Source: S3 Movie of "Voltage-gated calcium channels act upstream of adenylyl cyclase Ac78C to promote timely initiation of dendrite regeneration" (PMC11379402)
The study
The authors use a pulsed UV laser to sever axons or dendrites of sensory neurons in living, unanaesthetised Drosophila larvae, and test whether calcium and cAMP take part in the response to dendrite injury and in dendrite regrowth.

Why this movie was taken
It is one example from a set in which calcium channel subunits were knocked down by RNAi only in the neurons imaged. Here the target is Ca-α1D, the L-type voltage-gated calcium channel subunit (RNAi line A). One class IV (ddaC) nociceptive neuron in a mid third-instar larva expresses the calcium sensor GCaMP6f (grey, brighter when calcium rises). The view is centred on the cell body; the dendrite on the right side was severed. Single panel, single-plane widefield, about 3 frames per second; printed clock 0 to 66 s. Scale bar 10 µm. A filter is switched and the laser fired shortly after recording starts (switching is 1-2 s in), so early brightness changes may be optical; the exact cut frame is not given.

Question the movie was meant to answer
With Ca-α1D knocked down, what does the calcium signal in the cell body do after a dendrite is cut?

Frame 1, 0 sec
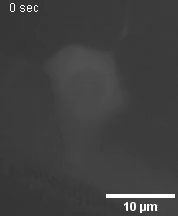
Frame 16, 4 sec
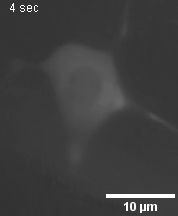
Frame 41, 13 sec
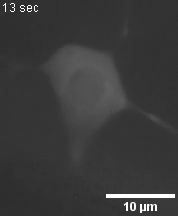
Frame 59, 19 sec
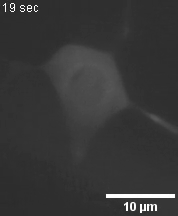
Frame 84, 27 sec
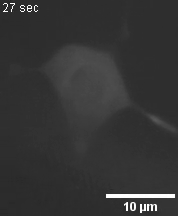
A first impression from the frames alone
The same dendrite excites its soma corner early but not later, when it glows at least as strongly. Seen: at 3-7 s the junction corner is the brightest part of the soma, while the dendrite is only moderately bright. At 19-24 s the dendrite is at its brightest, yet the corner has no excess and the soma is dimming. Inference: if the early corner signal were only calcium diffusing in from the visible dendrite, a bright dendrite should recreate it. The early phase may therefore need something brief, such as depolarisation-driven entry at the soma through non-L-type or residual channels, or store release. Alternatively the neck may have become less permeable, local buffering or pumping may have strengthened, or the later bright stretch may hold too little calcium to matter. GCaMP6f saturation and an early dendrite partly out of focus could mimic the mismatch.

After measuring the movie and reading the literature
Late dendrite glow fails to re-light cell body
In one cut nerve cell, a calcium signal swept into the cell body from one corner and faded, while a nearby piece of the branch grew brighter 10-20 seconds later without visibly re-lighting that corner, which a thin, distant or severed piece might do anyway.

The cause could not be tested: there is no calcium-insensitive reference, marked cut site, voltage signal or neck-permeability measurement. What follows separates what is seen from what is inferred.

Seen. After a dendrite cut in this one Ca-alpha1D knockdown cell, calcium signal swept into the cell body from the injured base. The junction corner was 1.46 times the upper soma at 3-7 s, against 0.62 before the cut, and 0.86 at 19-24 s. Meanwhile the outer visible dendrite rose from 113 to 198 in width-summed grey, without a narrower profile. The first reader's observation is confirmed in 1 of 1 knockdown cells. Against it, the late corner is still above its blurred pre-cut value, and a small corner bump overlaps a second dendrite rise near 50 s.

Also seen here: the inner 2 um of the branch dims with the corner, while everything beyond 4 um brightens. Soma halo may help, and the correlations mostly reflect slow opposite trends.

The control S1 movie repeats the main sequence with L-type channels intact: corner/far-soma 0.59, 1.79, 0.70, while the stump tip rises more than tenfold. It does not repeat the inner/outer split, since its inner stump also rises from about 80 to 265. Its tip also triples in 0.7 s, which suggests movement into focus, although soma sharpness and tip width hardly change. So 2 of 2 dendrite-cut movies show no second corner peak, but only 1 of 2 shows a division near the soma. The axon-cut movie forms late beads, by eye only.

Inferred. A thin neck of 3-4 um would pass perhaps 5-10% of the dendrite's excess to the corner, a change easily lost in the falling baseline. The outer stretch may even be the severed piece: it lights first with a blunt inner end, and S6A shows one such piece beside an unresponsive soma. A faint line later crossing the gap argues otherwise. Either way, a bright dendrite need not recreate the corner signal, so no new channel, store release or closing gate is required; none is excluded either, beyond store-channel RNAi leaving the soma peak intact.

The source paper reports the wave and its reduction by knockdown but in the figures I opened does not plot dendrite against soma. S5 was read as text only. An earlier class IV study saw calcium spread from a dendrite cut and the soma recover within 15 s. I rate this as probably ordinary geometry (about 60%), with focus or swelling a serious rival and a small chance (0.08) of true stump isolation.

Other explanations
1. The outer bright stretch is the severed piece (about 40%, a sub-case of the above). For: a blunt-ended outer piece lights first at frames 6-7, the corner at frame 8; 1 example in S6A bottom (Ca-alpha1T RNAi) shows a lit severed portion with no soma rise. Against: a thin line crosses the gap from frame 23 and the inner edge moves outward only about 0.3-0.5 um. Cut site unmarked.
2. Focus, position or swelling makes the late brightening (about 30%). For: frame 22-23 jump, single-plane widefield, moving larva; in S1 the tip triples in about 0.7 s (frames 34-36) and the inner stump rises with it. Against: in S3 the width-summed signal doubles without narrowing; S1 tip width 5.5 to 5.0 px and soma edge 0.098 to 0.102 hardly change at the step.
3. Brief depolarisation-driven entry through remaining VGCCs contributes to the early wave (about 35%, compatible with the best explanation). For: subunit RNAi lowers the soma peak. Against: gradient starts at the injured base. No voltage data.
4. Neck becomes less permeable or clearance strengthens (about 15%). Untested here; not required.
5. Store release (about 5%). RyR, IP3R, Stim, Orai RNAi leave the soma-average peak unchanged, which does not test the corner; ER-GCaMP shows no loss beyond bleaching (text).
6. GCaMP6f saturation: unlikely in the soma (explosion cuts read higher); dendrite not tested.

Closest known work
Nearest: PMC11379402 (opened, source): same early wave, dendrite signal, and a severed dendrite lit without soma rise (S6A). Left as new: only the late brightening plotted against the corner.
PMC3264548 (passages read): class IV single-dendrite laser cut with G-CaMP3; rise starts at the injury, spreads both ways, soma back to baseline within 15 s; mCD8-GFP does not change. The passages read give no late dendrite trace.
PMC8390926 (passages read): laser damage to class IV dendrites; proposed membrane damage, electrotonic spread and L-type entry; no later decoupling in what I read.
PMC12502544 (passages read): beaded mouse dendrites hold high calcium and block its spread; a mechanism lead only.
PMC6769104, PMC8706492, PMC9856751: search results only, not opened.

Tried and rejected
Drift, clipping and ROI choice do not explain the corner fall. Corner changes correlated weakly with spot brightness at 0-3 frame lags (0.09-0.16). The reader's refuting condition fails for the outer dendrite (113 early, 198 late) but is met for the inner 2 um (late 0.53-0.66 of its 8-12 s signal). A general two-pool split was dropped as a claim because S1 does not show it. First tracing script failed on a library argument and was rerun. Searches for sustained stump calcium with soma recovery found nothing closer (open titles and abstracts only).

